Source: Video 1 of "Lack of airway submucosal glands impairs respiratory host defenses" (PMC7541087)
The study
The authors use gene editing to disrupt ectodysplasin (EDA), a gene that initiates gland development, in pigs. They compare newborn edited and wild-type piglets to test what submucosal glands, which lie beneath the airway surface, do in defending the airway.

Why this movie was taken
It is the wild-type example for an ex vivo assay of mucus on the airway surface. A piece of trachea from a newborn pig is pinned flat, submerged in buffered saline at 37°C and treated with methacholine (100 µM) to stimulate gland secretion. Fluorescent nanospheres (red) are added to the saline to label mucus. The epithelial surface is imaged by reflected light (grey) on a confocal microscope. The white spot in the centre is reflected light, not a structure. Single view; playback is stated to be real time; the assay was recorded at 8-10 frames per second, and many file frames are repeats. No clock is printed. Scale bar 100 µm.

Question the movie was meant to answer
What form does the labelled mucus take on the stimulated wild-type surface, and what, if anything, does it do over time?

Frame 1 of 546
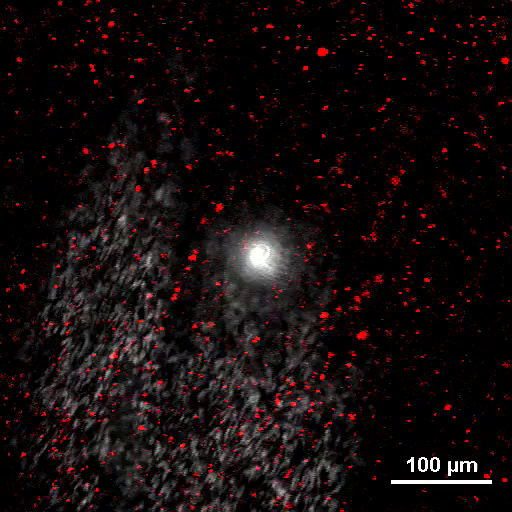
The tissue is newborn pig trachea, a ciliated epithelium whose submucosal glands open onto the surface through ducts. Methacholine, a muscarinic agonist, drives gland cells to secrete fluid and mucins. In earlier piglet work, gland mucus left the ducts as MUC5B bundles, goblet cells in the surface epithelium supplied MUC5AC that coated them, and the bundles were carried toward the larynx (PMC5596833). Under saline there is no air-liquid interface, so a mucus structure has to hold together by itself. The nanospheres show what form mucus takes and whether it moves, as a reference for EDA-edited piglets lacking glands, but not which cell made it: in another piglet study similar beads gathered on thin goblet-cell threads and did not bind gland bundles directly (PMC8620232).

At this moment no organised mucus is evident. The nanospheres lie mostly as separate specks and small clumps, over both the epithelium and the dark areas, where the uneven surface probably leaves the focal plane. Many are probably free in the saline or bound to small bits of mucus; a few loose rows beside the central reflection are too sparse to call a strand. The epithelium has a fine, streaky reflective texture, probably from its ciliated apical surface, but one frame cannot show ciliary beating or transport, and no gland duct opening can be identified.

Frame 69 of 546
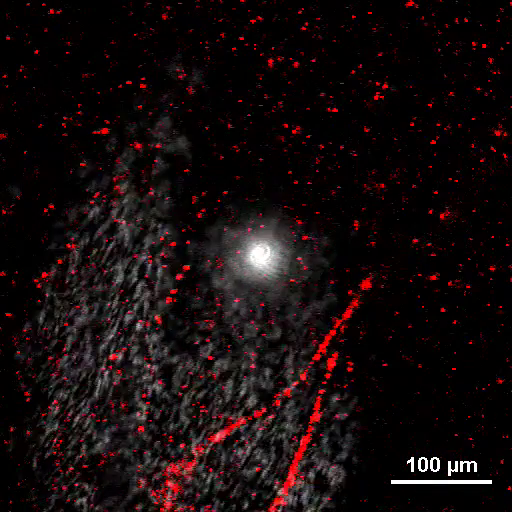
The wild-type airway is now transporting mucus as cohesive strands, giving a first answer on its form. A nanosphere-coated strand entered from the upstream side within the first half second, lying nearly along the line of travel, and its front advanced more than 100 µm past the epithelium, which stayed in place. Further strand mucus followed close beside it. By now one strand spans roughly 300 µm, bending over the ciliated surface toward a looser, clumped part. Its far end is no longer as far forward as labelled mucus was shortly before, so the leading part has probably left the focal plane, or this is partly a different strand.

The strand is slower than its surroundings. Its front covered only about 20-32 µm per recorded step, while isolated nanospheres on both sides streamed in the same direction at about 33 µm. Probably cilia move the saline and the saline carries the strand, which is held back by surface contact or by mucus still outside the field; bulk flow of another origin could contribute, and the ciliary beat is not resolved. Staying thin and continuous under saline fits bundled mucins. Earlier pig work makes glands upstream a likely source, but no duct is visible here.

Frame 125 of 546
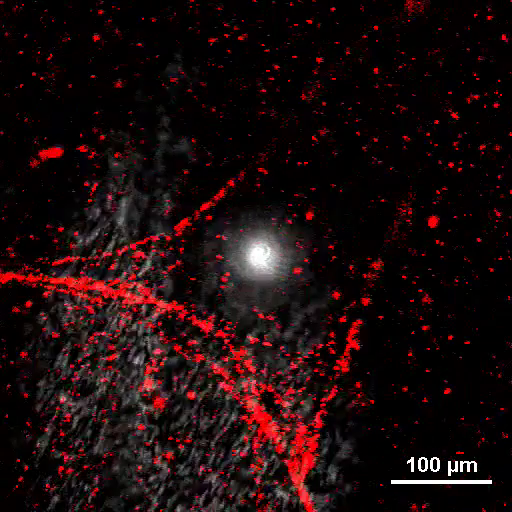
The wild-type surface is now carrying an interconnected set of mucus strands. The clumped part of the earlier strand was really a knot within a longer strand: more strand followed it into view, and the knot travelled over 400 µm across the field without falling apart, before becoming hard to identify near the far edge. A cross-link joined this strand to its neighbour as they advanced, so mucins seem to hold together between strands as well as along them.

Behind them a thicker strand, frayed in places, has swept in broadside, bowed across the direction of travel and converging with another strand at a Y-shaped junction. Two stretches along the bowed strand each advanced about 36-37 µm per recorded step in the same direction, so it arrived already bowed and moves as a rigid piece; nothing shows one end being held back. Isolated nanospheres keep nearly the same pace, at about 34-38 µm, and the epithelium stays put. The strand is therefore probably riding in moving saline, most likely driven by cilia, though other bulk flow remains possible. In pig trachea, crosswise bundles are known and are thought to maximise clearance (PMC10661087); clearance is not tested here.

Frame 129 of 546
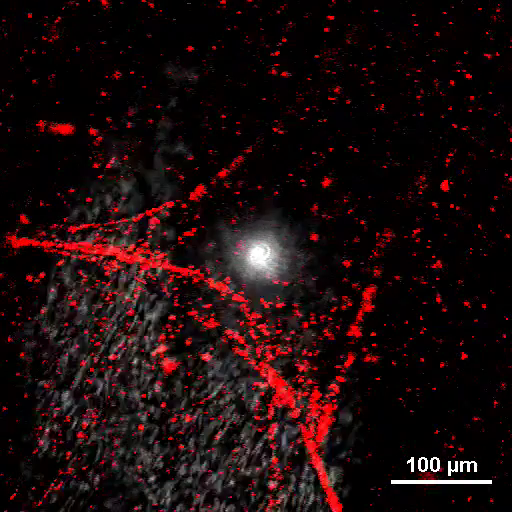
The wild-type mucus network is now being carried forward almost as one piece. The two converging strands, the stem below their junction and a clump behind the bowed strand all advance roughly 35-40 µm in the same oblique direction, while the epithelium stays in place. The bowed strand keeps its shape and does not break, even where it is frayed, so its mucins still hold together.

The junction moves about as far as the rest. Many isolated nanospheres well away from the strands shift by a similar amount. They may ride in saline that the cilia drive, or be bound to mucus too sparse to see, so bulk flow remains a serious alternative to direct ciliary pulling on the strands. The flow is not uniform: a small clump ahead of the strands moves only about 20-30 µm, so the network is gaining on it.

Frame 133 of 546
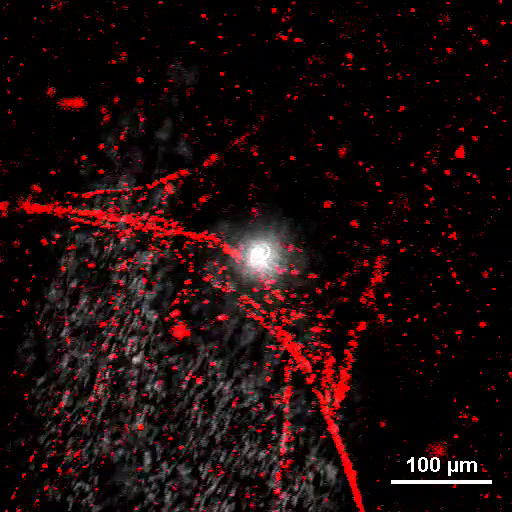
The wild-type mucus network keeps travelling as one connected piece. Both converging strands, the junction and the clump behind the bowed strand advance another 35-40 µm in the same direction, past an epithelium that stays put. This nearly matches the previous step, so the drive looks steady rather than a single surge. The junction also keeps its shape, without measurable stretch; since its surroundings move at the same pace, it may be carrying little load. The bowed strand's apparent gap coincides with the central reflection and a stretch that was already frayed, so it is not evidence of a break.

A thinner strand, previously a sparse row of nanospheres, is now clearer behind the bowed strand, running back from it roughly along the line of travel. It is probably another strand being pulled along, although cilia could be driving it separately. In other piglet tracheas, rows of beads like this marked thin threads from surface goblet cells (PMC8620232), so it need not be gland mucus.

Many isolated nanospheres again move about as far as the strands, so bulk flow remains possible. The small clump ahead moves only about 30 µm, again lagging slightly.

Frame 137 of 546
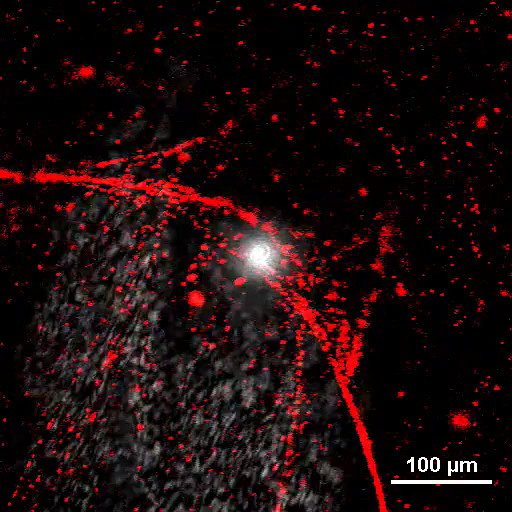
The wild-type mucus network makes another steady advance of about 35 µm, with its junction, bowed strand and trailing clump moving together past an epithelium that shows no matching displacement. If this is one recorded step at 8-10 frames per second, the speed is roughly 0.3 mm/s. The thin trailing strand keeps pace and still reaches the bowed strand, which fits its being attached and towed, though shared flow would look the same.

The frayed stretch has partly cleared the central reflection, and loose nanospheres span it. This supports thinning or sparse labelling rather than a break, so the mucins probably remain connected there. The junction's outer arm is fainter, probably because it is leaving the focal plane.

The small clump ahead moves about 33 µm, so the lag I noted earlier has nearly gone. With many isolated nanospheres also keeping pace, strands and surrounding fluid seem to move together, probably driven by cilia, but their separate contributions cannot be told apart here.

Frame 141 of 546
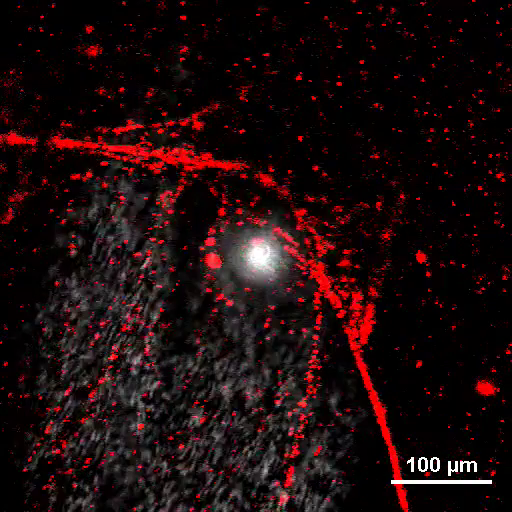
The wild-type mucus network makes another advance of about 36 µm, matching the previous steps. The frayed stretch of the bowed strand has now moved off the central reflection and can be followed. The thick, well-labelled pieces on either side of it stay roughly 105-110 µm apart, while sparse rows of nanospheres cross between them. The mucus there therefore neither parts nor measurably stretches, and it probably continues as several thin or poorly labelled filaments, though fluid carrying both sides equally would also keep that spacing.

The thin trailing strand, now a more continuous beaded row, still meets the bowed strand and advances with it, which again fits towing by an attached network.

The small clump ahead moves only about 20-25 µm, so its lag has returned, and my last note made the motion sound too uniform. It may lie at another depth in a ciliary flow that varies with height, or over cilia that drive less strongly.

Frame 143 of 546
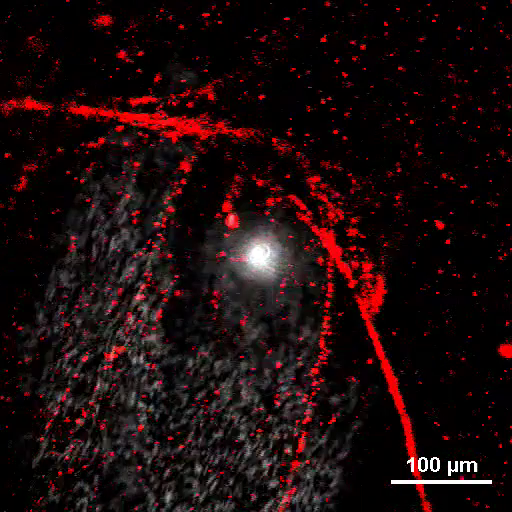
The wild-type mucus network advances another 35 µm or so as one piece, past an epithelium that shows no matching displacement. The same distance took twice as many file frames before, so with repeated frames this is probably again one recorded step rather than a speed-up. The two thick stretches flanking the frayed part of the bowed strand keep their spacing, and the thin beaded strand still meets the bowed strand and keeps pace with it.

Clumps outside the thick strands move less evenly. The small clump ahead covers about 30 µm, while one beyond the junction and a bright one behind the bowed strand cover just over 40 µm. That bright clump is gaining slightly on the strand, so the strand cannot simply be towing it; local ciliary flow or contact probably drives it. A network that holds a common speed amid such uneven motion fits mucins linking its parts and averaging the local drive, though differences in depth could also explain the spread.

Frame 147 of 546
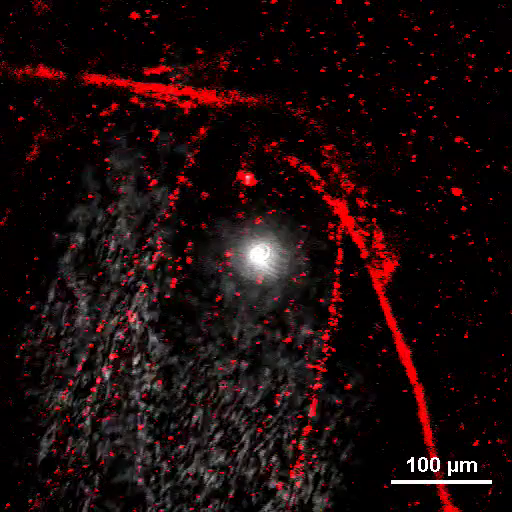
The wild-type mucus network makes one more step of about 32-36 µm in the same oblique direction, past an epithelium that shows no matching shift. The thick stretches of the bowed strand keep their spacing, so measurable stretch is still absent. The sparse nanosphere rows bridging them are fainter, though, which leaves continuity there less certain; thin mucus leaving the focal plane is likelier than a break.

A second beaded row behind the bowed strand, nearer the other thick stretch, keeps roughly its order as it advances about 35 µm. It is probably another thin strand in the network, though attachment is not proven.

The bright clump moves about 45 µm, again outpacing the strand. Its smaller attached piece changes from leading to lying more to one side, so it may be tumbling in local shear. That supports fluid motion or uneven ciliary contact, beyond towing, and both are probably cilia-driven.

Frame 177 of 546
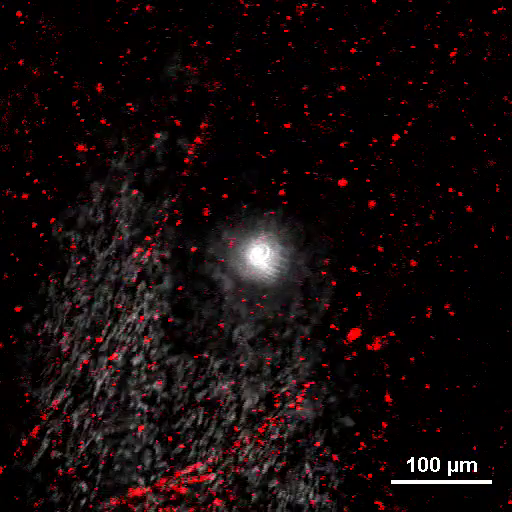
The wild-type surface has carried the interconnected mucus network out of view, and fresh mucus is arriving behind it. The stem beyond the junction left across the forward edge. The bowed strand dimmed along much of its length while still in the field, keeping its line without visibly parting, so it probably lifted out of the focal plane rather than dissolving. The thin trailing strand stayed sharper for longer, then faded too, which suggests that the network spans several depths.

A pair of bright clumps entered behind the network and covered about 145 µm in 15 file frames, close to the network's earlier pace, and kept going after the thick strands had gone from view. Their drive therefore probably does not depend on towing by those strands, which fits continuing ciliary propulsion, directly or through the saline.

New beaded rows and a denser, frayed band now lie obliquely over the epithelium on the incoming side. This suggests repeated strand delivery from upstream, probably from glands, though no duct is visible.

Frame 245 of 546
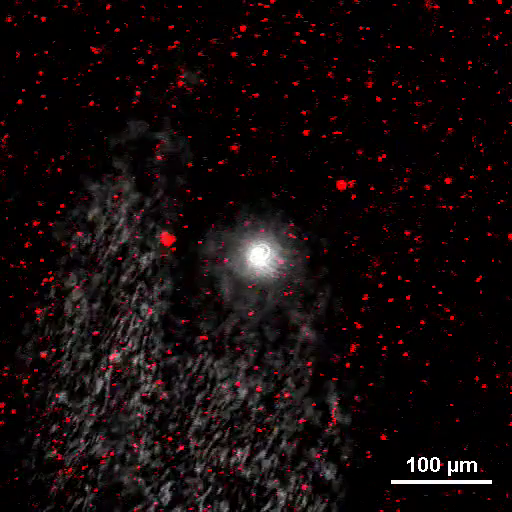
The wild-type airway has now delivered and cleared a second mucus network, so strand transport comes in bouts, with only dispersed nanospheres and isolated clumps following it here. The frayed band was its leading part: it swept forward over the epithelium as a crosswise strand more than 300 µm long. It advanced about 40 µm per recorded step at first, level with the isolated nanospheres around it, but only 32-36 µm before it left, while they still covered about 36-40 µm. It was therefore probably slowed relative to the fluid, by surface contact, by a tether outside the field, or by lying at another depth. A thinner strand converged with it toward one end. Beaded filaments followed it, one lying crosswise and another trailing roughly along the line of travel, before these too left view or faded. This repeats the first network's pattern of a thick strand joined by finer ones. The finer ones could be goblet-cell threads that have gathered onto a thicker bundle, as seen in other piglet tracheas (PMC8620232).

After the network passed, two widely separated clumps moved about 130 µm in parallel over 11 file frames, faster than the strand. Drive therefore persists without visible strands, probably from cilia moving the saline, clumps or both. The gap more likely reflects intermittent mucus supply from upstream than stalled transport, though mucus passing outside the focal plane would be missed.

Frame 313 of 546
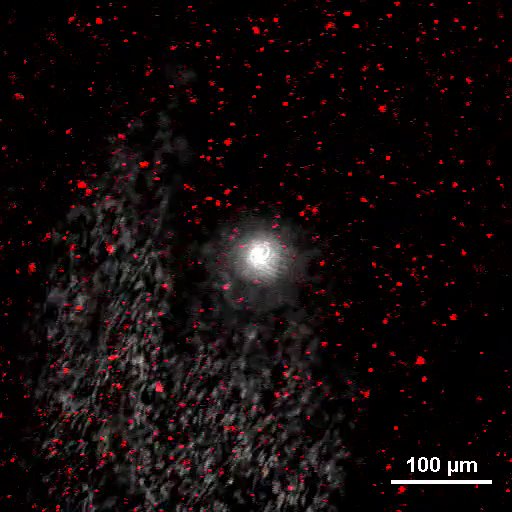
The wild-type airway keeps transporting material although no organised mucus strand crosses this field. Several bright clumps, each probably a nanosphere-coated mucus fragment or a nanosphere aggregate, travel separately in the earlier oblique direction past an epithelium that stays put. They cover about 110-140 µm per 11-12 file frames, at least as fast as the networks. The isolated nanospheres stream the same way throughout, at about 38 µm per recorded step or roughly 0.3 mm/s, and they keep this pace after the last bright clump has left. Transport therefore does not depend on a strand and probably comes from ciliary beating that drives the saline, with the clumps riding in it.

At that speed, roughly 0.7 mm of strand-free material passes in a couple of seconds. My earlier "intermittent supply" should therefore be read as sparse spacing of strands arriving from upstream, not as glands pausing, since methacholine-driven gland secretion is known to last minutes. Strands passing to the side or out of focus would be missed.

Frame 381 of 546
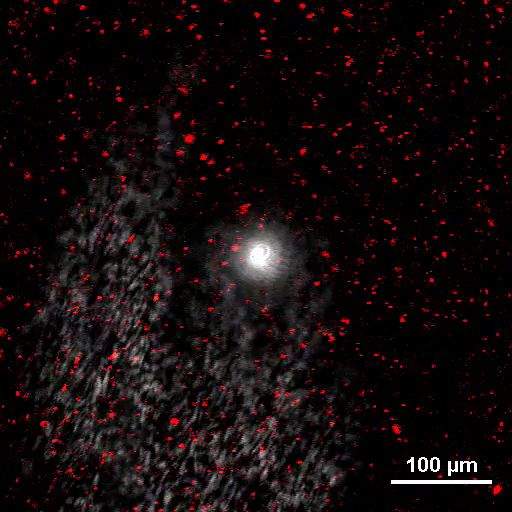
The wild-type airway surface is still between strands, but transport has not paused: isolated nanospheres and small clumps stream over the epithelium at about 39 µm per recorded step, in the same oblique direction and as fast as when strands passed. None join into a strand or network. The gap therefore reflects sparse strand delivery from upstream rather than failing cilia, assuming that cilia drive this flow.

A minority of the label does not travel. Roughly 50 small spots, scattered over the in-focus epithelium, hold their places while others come and go, and the largest is a small cluster. They are probably nanospheres bound to the cell surface, to bits of mucus still anchored to cells, or to patches without effective ciliary drive. No strand grows from them, so nothing identifies any of them as a gland duct. Their number does not rise, so nanospheres are not visibly building up; retention is widespread but slight beside the moving stream.

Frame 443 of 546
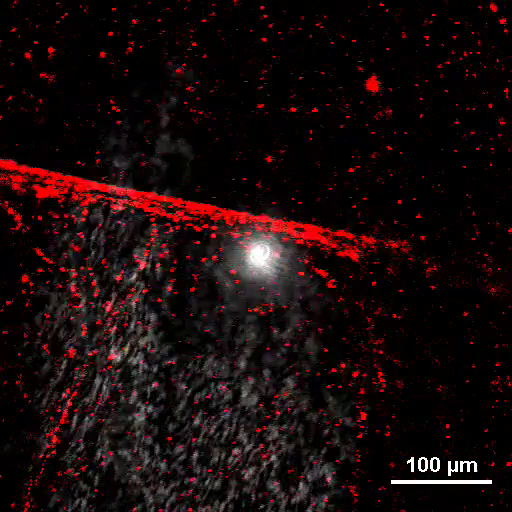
The wild-type airway is delivering a third bout of strand mucus, which again fits sparse arrival from upstream rather than stopped supply. A thick crosswise strand enters and sweeps over the epithelium at about 34-38 µm per recorded step, close to the earlier networks. It now spans more than 400 µm, nearly straight, with a sharp leading edge and a frayed rear. It holds that line as it advances, so its mucins are probably bundled, perhaps under some tension. Beaded filaments follow it roughly along the line of travel, repeating the earlier architecture.

Isolated nanospheres move about 37-42 µm per step, slightly faster than the strand. A clump ahead covers about 125-130 µm per 10-11 file frames, widening its lead from roughly 95 to 155 µm. The strand is therefore not pushing it; cilia-driven saline probably carries it, while the strand may be slowed by surface contact or trailing mucus.

Most of the nanosphere spots stuck on the epithelium, including the largest cluster, remain after the strand passes over them, so passage does not guarantee removal. The strand may have ridden above them.

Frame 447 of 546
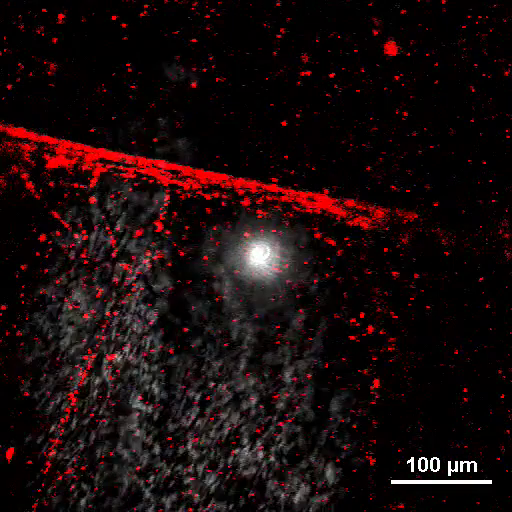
The wild-type strand keeps sweeping forward as one coherent piece, moving about 33 µm past an epithelium that shows no matching shift. This is probably one recorded step, slightly below the first network's pace. Thick, well-labelled stretches near opposite ends move equally and stay about 270 µm apart, so the bundled mucins show no measurable stretch. At least one fine beaded offshoot at the frayed rear, now more distinct, advances with the strand, so it is probably attached.

Isolated nanospheres move about 39 µm in the same step, and the clump ahead about 40 µm, extending its lead again. A short fragment behind the strand apparently moves about 40 µm too, and so gains on it. With material on both sides moving faster, the strand probably lags the local cilia-driven flow, through surface contact, a different depth, or mucus holding it beyond the field. In other piglet tracheas, bundles also moved slower than the surface liquid, which was attributed to MUC5AC from goblet cells anchoring them (PMC5596833). This fragment is not dragging the strand back, which weakens my earlier suggestion that trailing mucus slows it, although other trailing filaments still could.

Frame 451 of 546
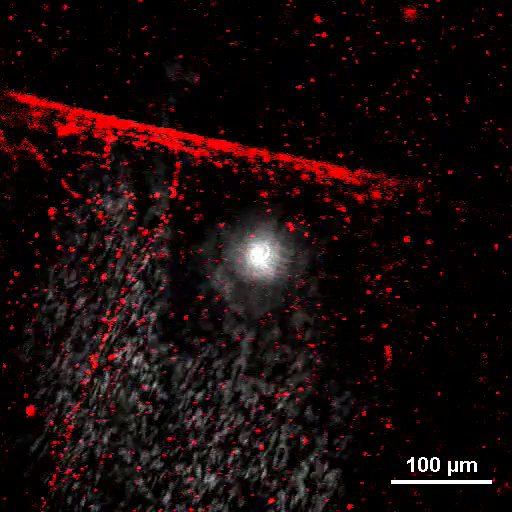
The wild-type strand makes another steady step of about 33-35 µm past an epithelium that shows no matching shift, keeping its nearly straight line and angle without visible bending or stretch. Two beaded offshoots from the frayed rear are now clearer. Each still joins the strand and moves with it, and they stay roughly 65 µm apart, which strengthens the case that fine filaments are attached branches.

The strand again lags the fluid: isolated nanospheres cover about 39 µm, the clump ahead about 41 µm, and a bright one well behind the strand nearly 50 µm. An elongated fragment behind the opposite end moves only about 33 µm, although isolated nanospheres in that region average about 37 µm, so objects at the same place differ in speed, probably because they lie at different depths or touch the surface differently. The offshoots also keep trailing rather than folding forward, as faster fluid from behind might make them do. They probably lie in slower-moving fluid or touch the surface, while the fast clumps ride at another depth.

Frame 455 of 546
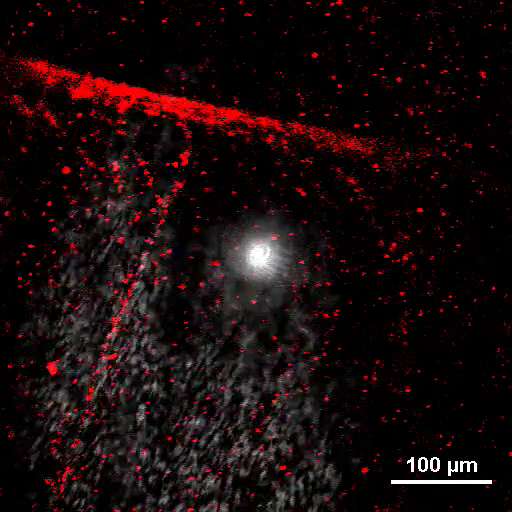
The wild-type strand stays cohesive as it advances another 32-35 µm or so past an epithelium that shows no matching shift, so drive remains steady. Its line and angle are kept, but its sharp leading edge has softened and its far end has thinned to scattered nanospheres. Earlier networks faded this way without parting, so the strand is probably starting to leave the focal plane rather than fraying apart.

The two offshoots remain about 60-65 µm apart but now differ. One is only a short stub, either out of focus or drawn in against the strand. The other still trails but bows sideways, which suggests it is flexible and not pulled taut, so it is unlikely to be a strong brake.

Behind it, a beaded row more than 200 µm long moves about 40 µm roughly along its own length. It is probably a fine mucus filament, though a gap leaves its attachment unproven. The bright clump behind the strand covers about 47 µm, still outpacing it, so local drive remains uneven.

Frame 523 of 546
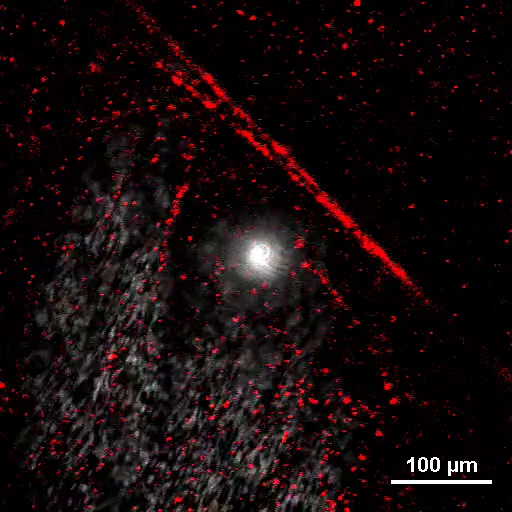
The wild-type airway has cleared its third strand and is now carrying a fourth bout, so strands arrive irregularly: this one followed within a second, after a much longer previous gap. The thick strand crossed the forward edge, and fine beaded rows kept passing along the line of travel behind it before thinning out, so filaments probably trail a thick strand for hundreds of micrometres.

The new crosswise strand is narrower and partly double. It advances about 38-41 µm per recorded step over a stationary epithelium, at a constant angle and straight over 400-500 µm. Isolated nanospheres speed up as it crosses, from about 39 to 44-46 µm per step, and the strand does not follow, so it lags the flow most at the end. Its two filaments travel together and merge partway along, which suggests that mucins bundle by lateral joining, perhaps held under tension. Beaded rows again follow it, though their attachment is unproven.

The bright clump that had outpaced the third strand then covered only about 95-105 µm per 11-12 file frames, so its extra speed was not sustained, consistent with locally varying ciliary drive.

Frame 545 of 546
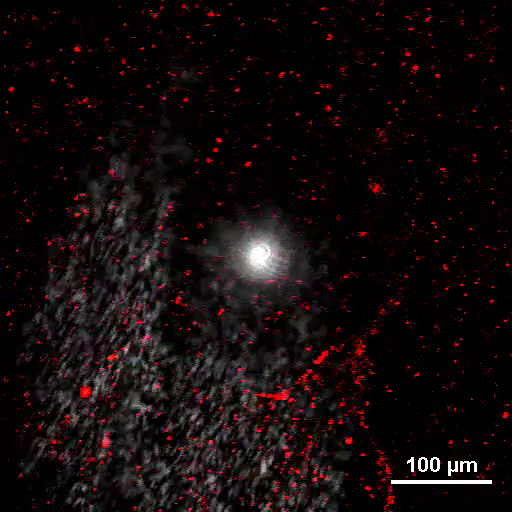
The wild-type airway has carried its fourth strand out of view and is delivering more linked mucus within a second or so, so bouts can follow almost back to back. The fourth strand kept advancing about 37-41 µm per recorded step while its whole length dimmed and blurred, still in line. It therefore probably left the focal plane rather than breaking.

The arriving mucus is looser: beaded filaments meet at a bend, one lying at a steep angle to the previous strand and another trailing back along the travel route. They advance about 40 µm per step together, so they are probably joined, though clumps ahead and to the side move about 38-47 µm and isolated nanospheres 41-46 µm, and shared cilia-driven flow could do the same. Strand orientation is evidently not fixed by the direction of travel.

Many of the nanosphere spots stuck on the epithelium, including the largest cluster, stay put to the end, so transport coexists with scattered local retention. Over the movie, stimulated wild-type mucus appears as branching strands that ride in, and at times lag, a continuous stream of nanospheres. Gland secretion and ciliary drive are the likely causes, though neither a duct nor the beat was seen.

